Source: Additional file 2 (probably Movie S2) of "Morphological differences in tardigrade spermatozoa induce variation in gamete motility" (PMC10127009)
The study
The authors film mating pairs of two tardigrades, Paramacrobiotus sp. (strain TYO; longer spermatozoa) and Macrobiotus shonaicus (shorter spermatozoa), to record and compare the movement of their spermatozoa. Earlier work had shown that in both species the male ejaculates into the water outside the female.

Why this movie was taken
It is one of the basic recordings of a female and a male placed together in a droplet of mineral water in a thin gap between cover slips. Inverted phase-contrast microscope, 20x objective, red stroboscopic LED, high-speed camera; no stain or fluorescent marker, so grey levels are optical contrast only. Single panel. The methods give 150 frames per second for recording; playback speed is not stated, and many frames in the file are repeats. No clock or scale bar is visible in the frames supplied. Unsure: the caption names neither the species (M. shonaicus is possible from file order only) nor which animal is the male.

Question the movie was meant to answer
What can be seen in the water around the pair during mating, and if spermatozoa are visible, what do they look like and how and where do they move?

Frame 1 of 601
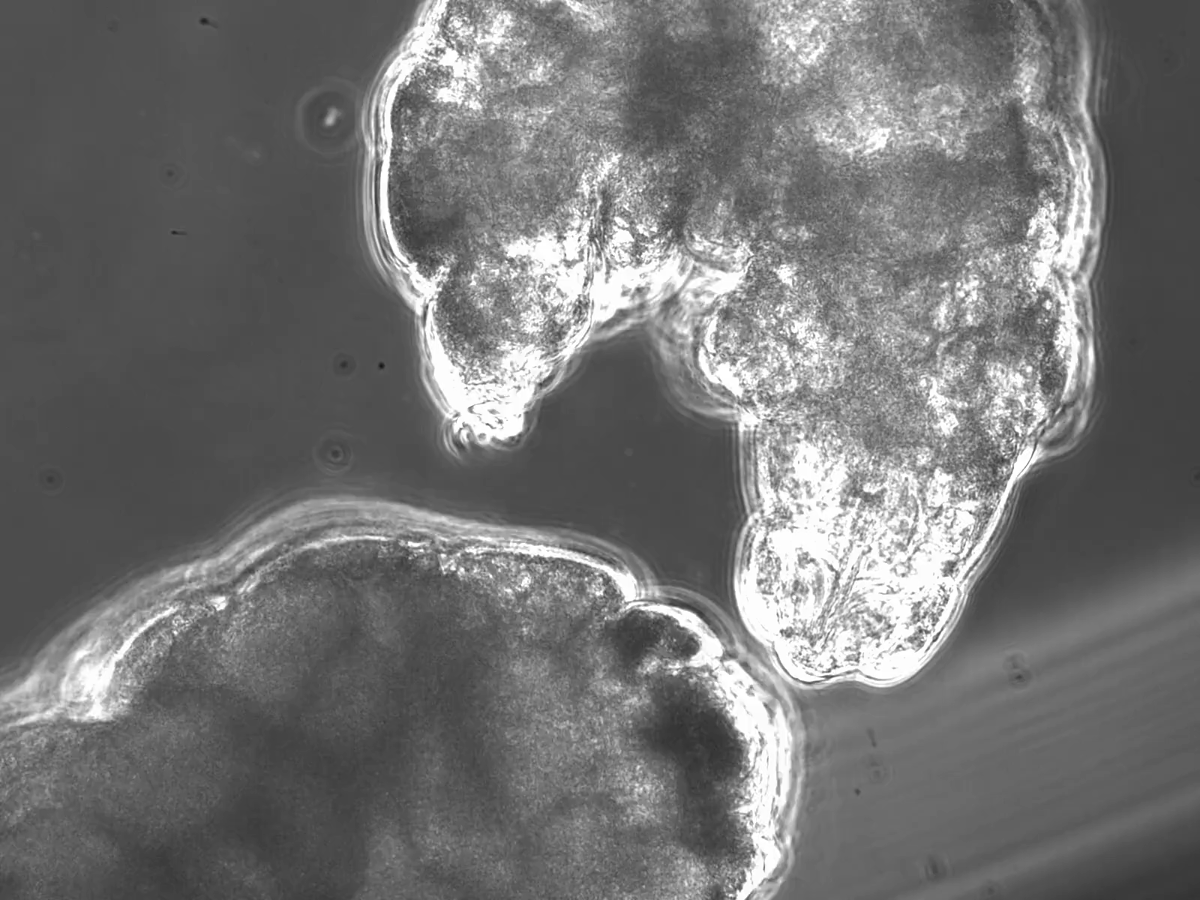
Two tardigrades, one male and one female, lie close together in a thin film of water. Each is enclosed in a flexible cuticle and walks on clawed, stubby legs. In earlier work on these two species, the male ejaculated into the water outside the female. The spermatozoa, flagellated cells with slender heads, must therefore cross open water to reach the female's cloaca, the opening through which fertilization or sperm storage can follow. The movie tests whether such cells appear around the pair, and what shape and swimming they show.

The animals are now side by side, with the tapered end of the upper one beside, and perhaps touching, the rounded end of the lower one. A leg of the upper animal ends in a bright tuft that is probably its claws. Neither sex nor body end can be assigned safely from this view, so this could be courtship contact or simply crowding in the gap.

No clear cloud of spermatozoa has formed, and the water between the bodies looks nearly empty. A few specks lie nearby, and two beside the upper animal have short, tail-like extensions. These could be spermatozoa, bacteria or debris; only self-driven movement in later frames would help separate them.

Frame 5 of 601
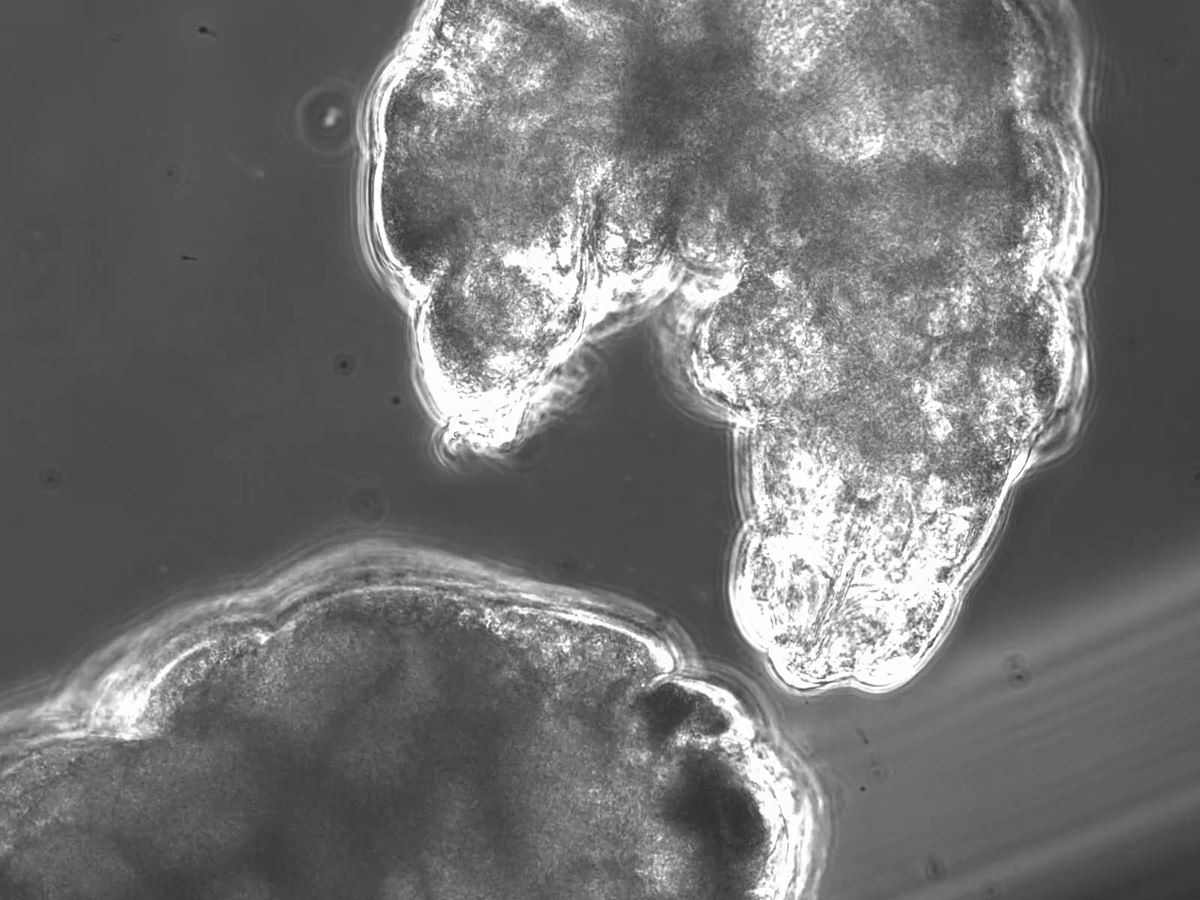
The lower tardigrade is moving under its own power, sliding obliquely past the tapered end of the upper animal and opening the water gap beneath that animal's leg. The upper body and the specks that look stuck to the glass hardly shift, so the whole droplet is not drifting. The lower animal is probably pushing with legs hidden beneath it, its muscles working against the pressurized fluid of the body cavity. The upper animal shifts only slightly, its clawed leg moves a little, and a blurred structure, perhaps another leg, emerges beside it.

Loose specks travel in the same direction as the lower body, fastest near it and more slowly farther away, as expected if the moving animal drags water along. The short-tailed speck beside the upper animal's flank follows this pattern too, so its movement gives no evidence of flagellar swimming. No release of spermatozoa is visible, and the two animals' movements do not yet amount to recognizable mating.

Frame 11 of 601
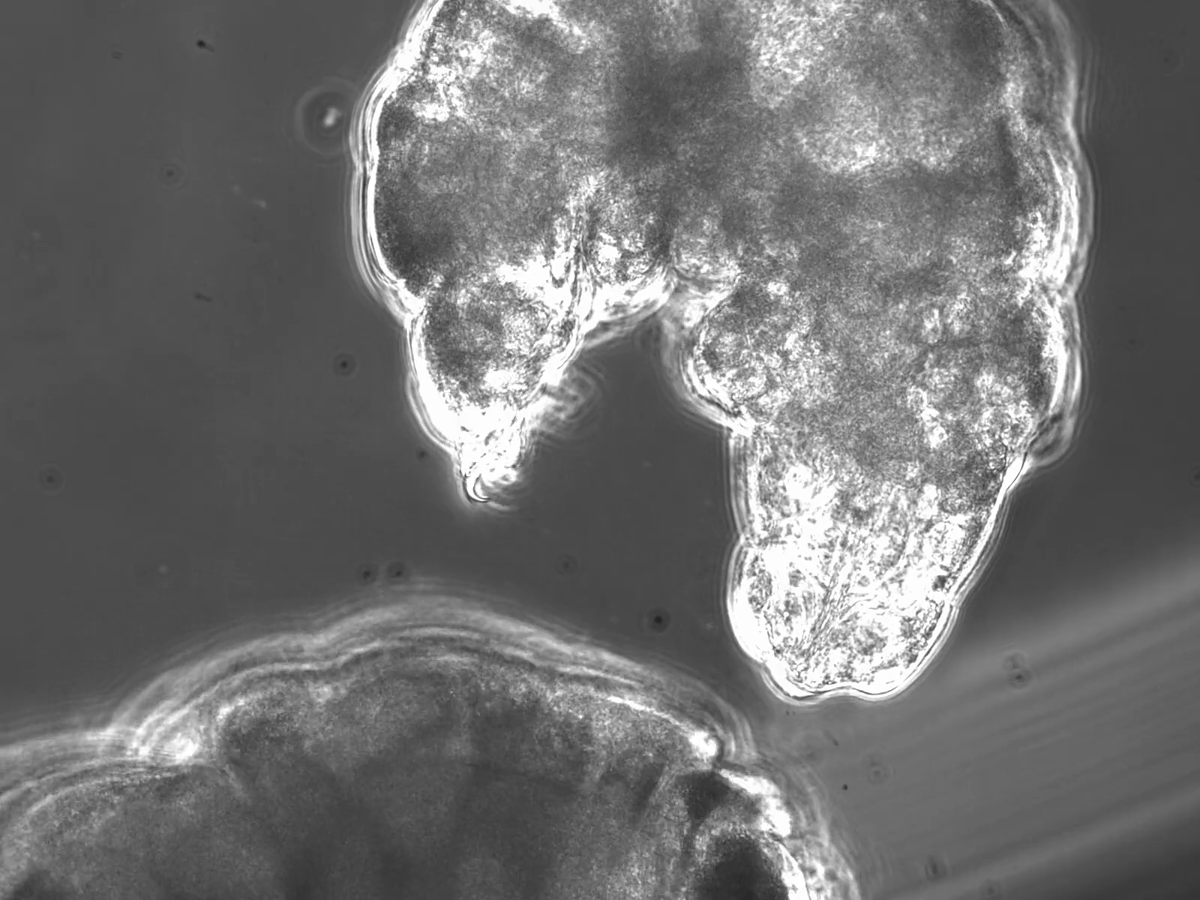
The upper tardigrade is extending a leg while its neighbour keeps walking away. The leg tip lengthens and narrows into the gap, and a curved hook now shows at its end, supporting the earlier reading of claws. Tardigrade limbs are known to have muscles that retract them, with body-fluid pressure helping to push them out, so this animal is probably relaxing leg retractors and reaching for a foothold. Its trunk barely shifts, and the claw grips nothing visible.

The lower animal's rounded end moves farther past the tapered end, and its flank becomes more blurred, perhaps because the body is rolling as hidden legs push. Water seems to fill the space it leaves: specks beyond the tapered end drift back toward the gap, so displacement adds to the drag suggested earlier.

Dark dots in the gap are exposed as the body withdraws and then stay put, so they are not fresh ejaculate. The tailed speck still drifts with the water, and neither swimming nor sperm release is visible.

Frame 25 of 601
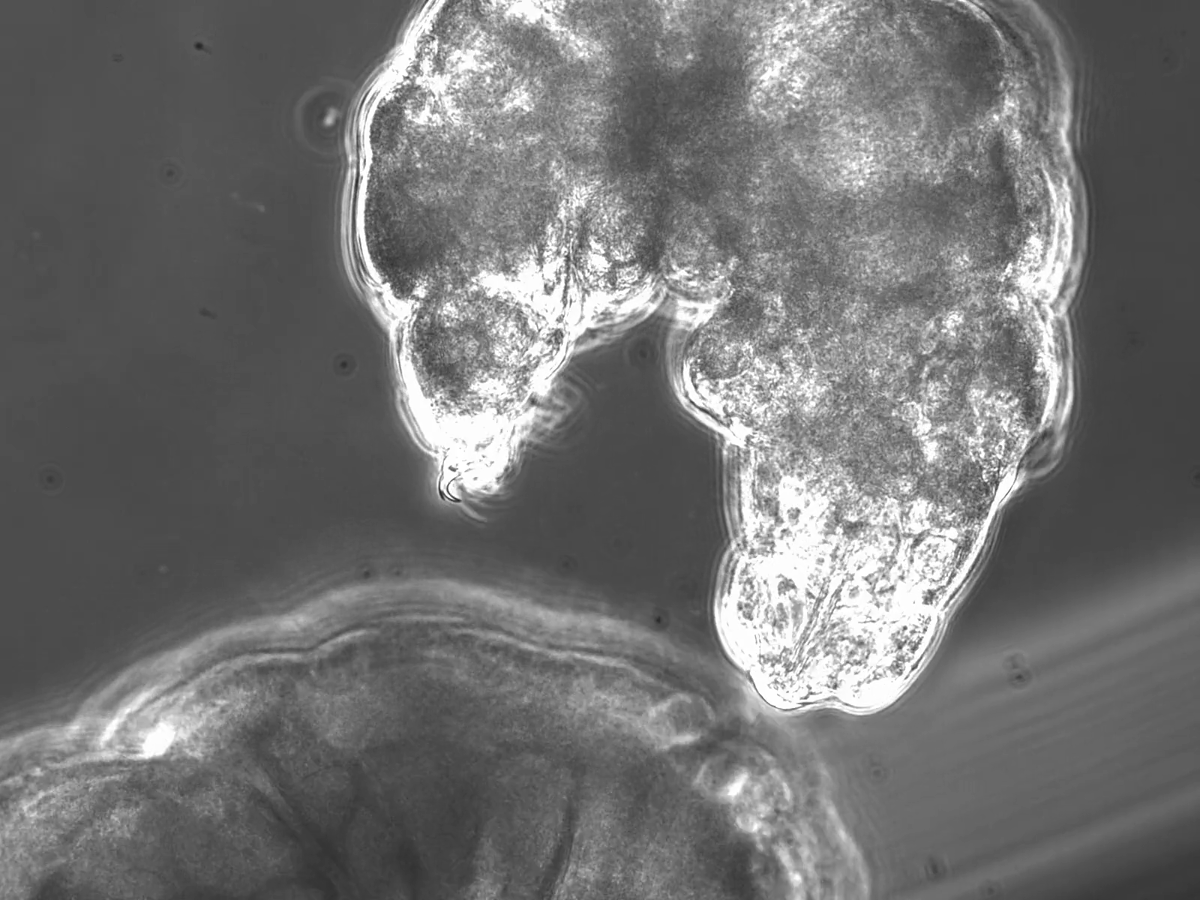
The two tardigrades stop separating and close back together. The lower animal no longer slides away; its back or flank swells into the gap, partly covering ground it had just exposed. A rounded lobe replaces the dark patch at its near end, and dark bands appear inside the trunk, probably gut folds or organ boundaries. Body rolling, or a lift within the water film, would bring different tissue into focus and explain these changes together, without true swelling.

The upper animal sweeps its claw inward, then back outward past its starting point. Its trunk shifts the same way as the return stroke, and its tapered end pushes slightly toward its neighbour. Opposing leg muscles could drive the swing, but the claw holds nothing visible, so hidden legs more likely move the trunk.

The dots near the lower animal stay fixed, while the tailed speck creeps only slightly. Nothing shows flagellar swimming, and no ejaculate appears.

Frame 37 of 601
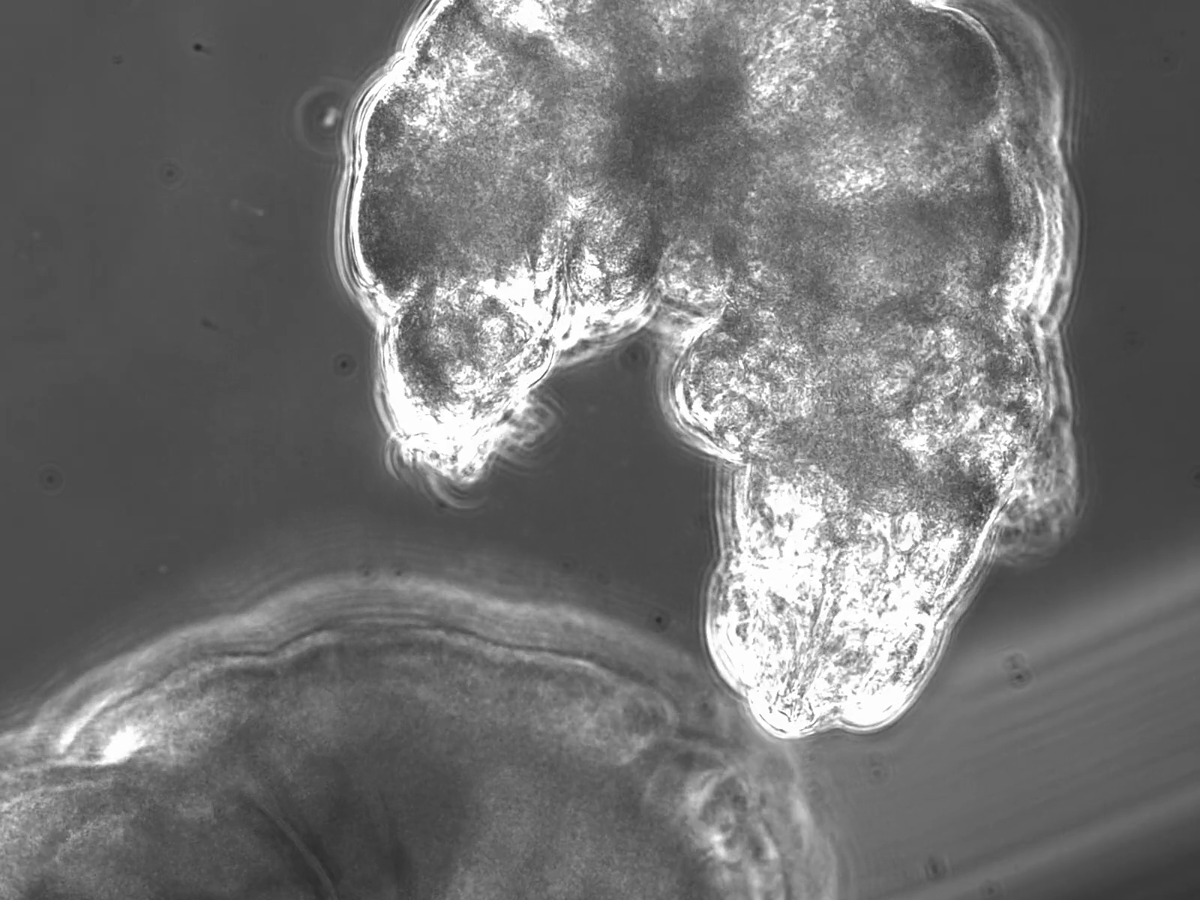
The upper tardigrade is stepping: one leg draws in while another comes out on the opposite side of the trunk. The clawed leg beside the gap steadily shortens, broadens and swings outward, and its hook tilts out of clear view, as expected if retractor muscles pull the tip in or turn it. Later, a blurred lobe, probably another leg, emerges on the far flank near the base of the tapered end. That end lengthens slightly toward its neighbour, probably through trunk muscles and body-fluid pressure, perhaps helped by hidden legs.

The lower animal now slips sideways again, so the closing noted before was only a brief pause. Several dark bands in its trunk fade or shift, which supports rolling rather than swelling. The upper animal's advance could be following its partner or undirected walking.

The dots in the gap stay fixed and the tailed speck only creeps, so there is still no sign of ejaculation or sperm swimming.

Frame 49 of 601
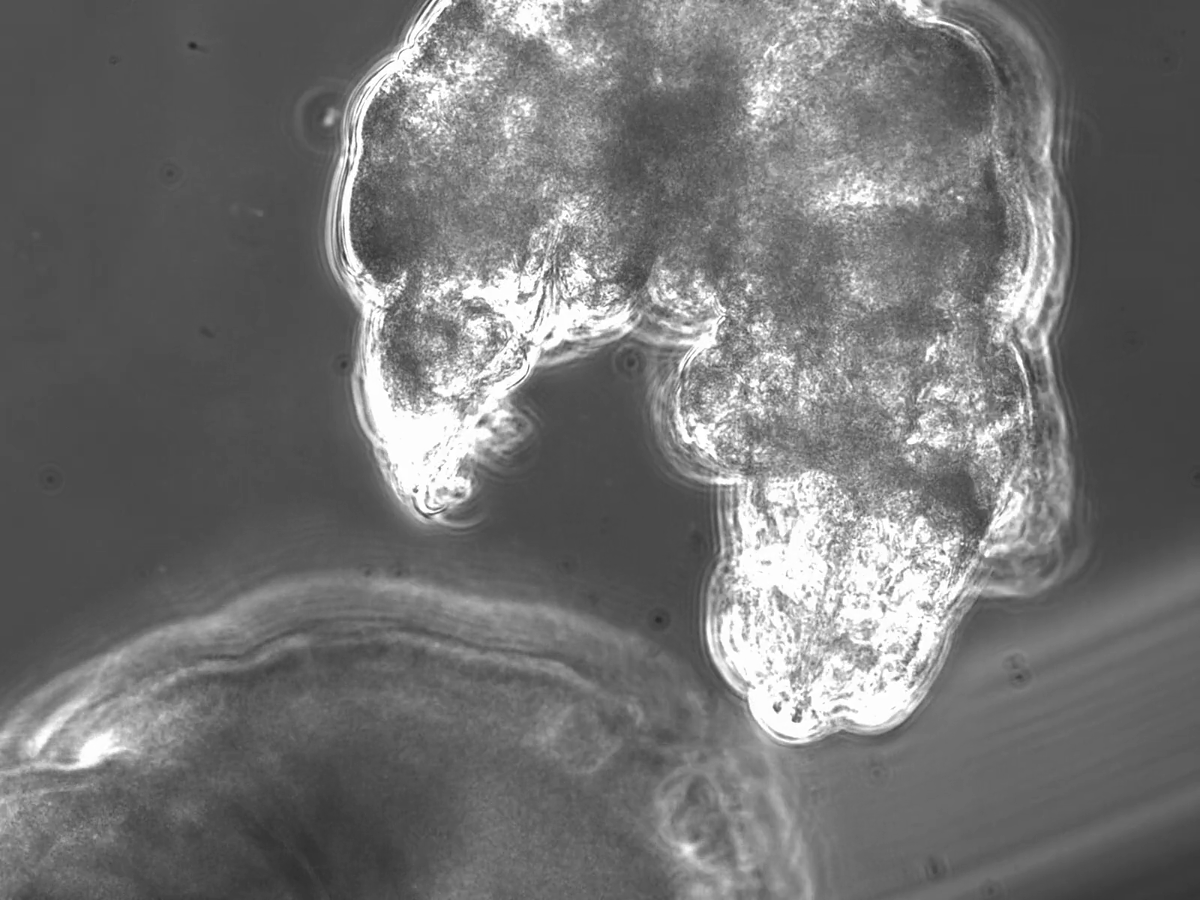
The upper tardigrade now pushes out two legs at almost the same time, one on each side of the trunk, so it is still stepping. The clawed leg reverses its earlier withdrawal: it lengthens to a narrow point and its hook turns back into view while its base swings outward, as expected if leg retractors relax and body-fluid pressure refills the limb. The lobe on the far flank lengthens to a bright, ragged tip, strengthening its reading as a leg. It then blurs as it probably tilts toward the glass to find a foothold.

These reaches bring little progress: the trunk shifts slightly sideways, while the tapered end stays almost in place. In a film this thin, the claws may simply find little to grip. The lower animal keeps slipping away slowly, so neither partner is clearly holding the other.

The tailed speck moves only slightly, without visible tail beating, and no ejaculate appears.

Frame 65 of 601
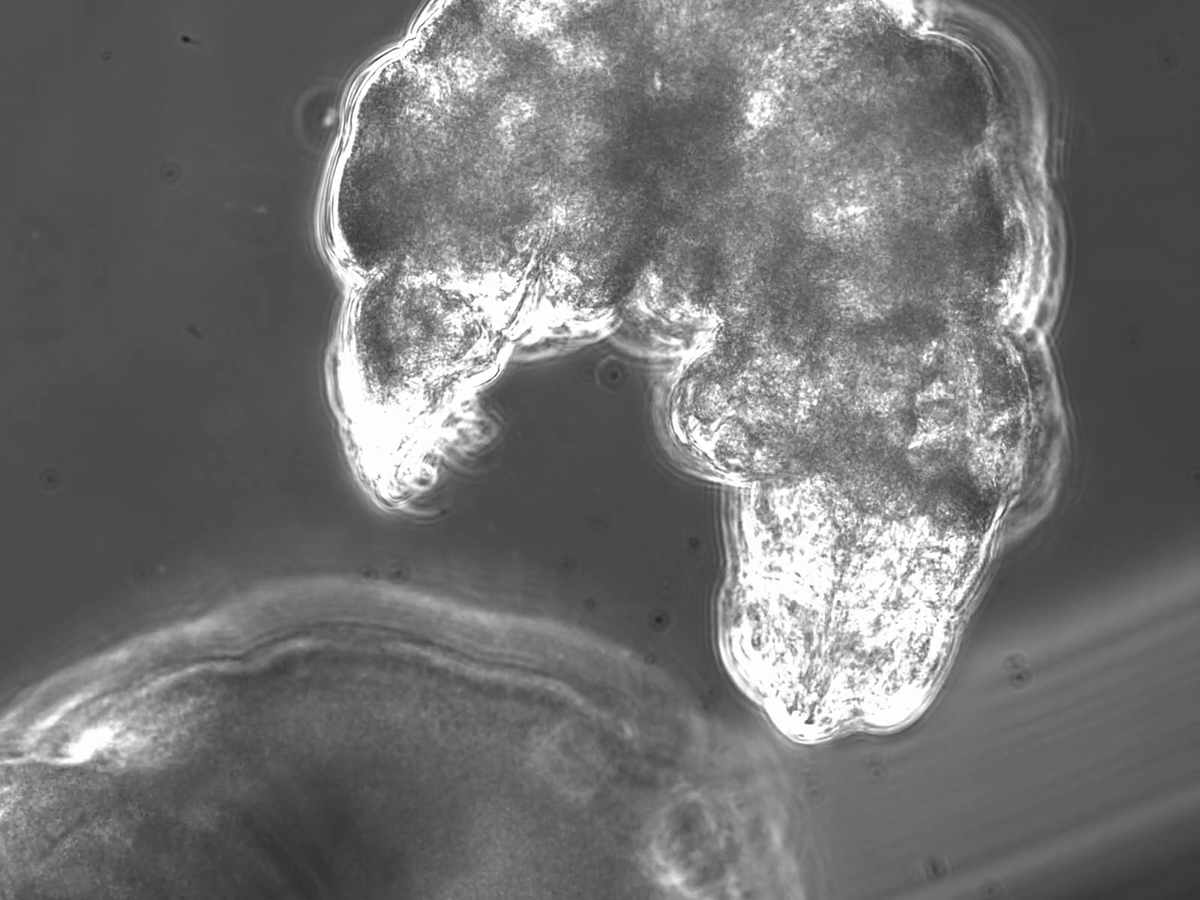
The upper tardigrade pulls in the far-flank leg it had just put out while the clawed leg beside the gap, still extended, swings outward. The far leg's blurred lobe steadily shrinks against the trunk, as expected if its retractor muscles shorten. The trunk's near flank bulges the same way as the clawed leg, so trunk muscles, or body fluid displaced from the withdrawn limb, could contribute. The tapered end leans the opposite way and its lobed rim smooths, suggesting the body flexes in place rather than walks; its tip gains almost no ground.

The lower animal slips away only slightly, and its rounded end blurs further, as with continued slow rolling.

Not every dot in the gap is fixed: one beside the upper trunk shifts with the trunk edge, while others stay put. Specks beyond the clawed leg, including the tailed one, edge outward with the flank, so displaced water explains them. No ejaculate or swimming sperm is visible.

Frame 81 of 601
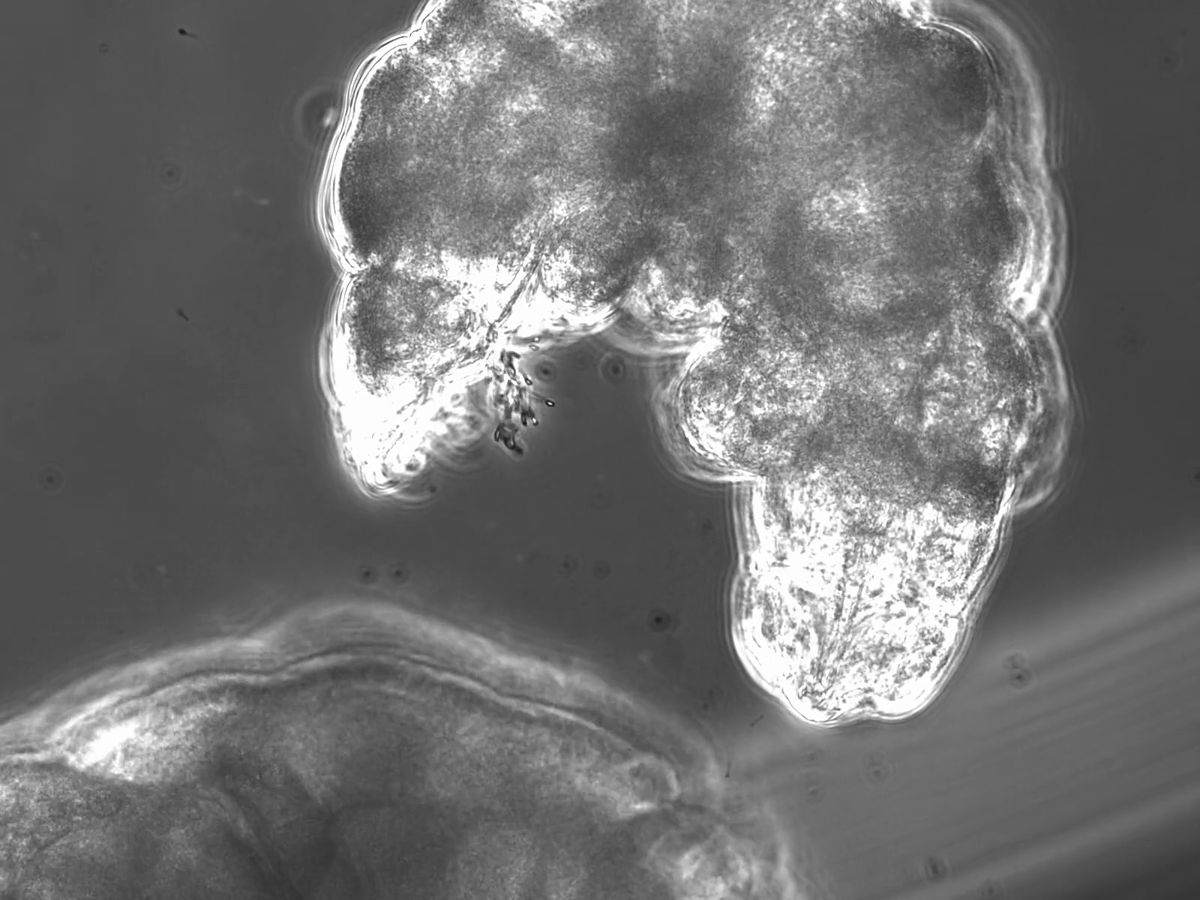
The upper tardigrade is expelling a packet of small, elongated bodies into the water, probably an ejaculation. A first dark body appears at the inner base of the clawed leg about a third of the way through this interval; it is quickly joined by a tight clump that becomes a cluster of a dozen or more pieces of similar size and shape, spreading more slowly later. It appears where a thin dark line inside the trunk reaches the body edge, perhaps a duct or fold leading to the cloaca. If so, this animal is the male, the clawed leg probably belongs to the hind pair, and the tapered end is probably the head, curled toward it.

The tapered end and clawed leg pull in slightly meanwhile, so muscle contraction may be raising body-fluid pressure and squeezing the packet out. Several pieces carry a bright tip that points away from the opening, and a fine thread trails behind one outlying piece, which fits sperm better than faeces, although the eutardigrade cloaca also passes gut contents. Self-driven swimming is not yet evident. The cluster stays beside its source while the lower animal slips farther away.

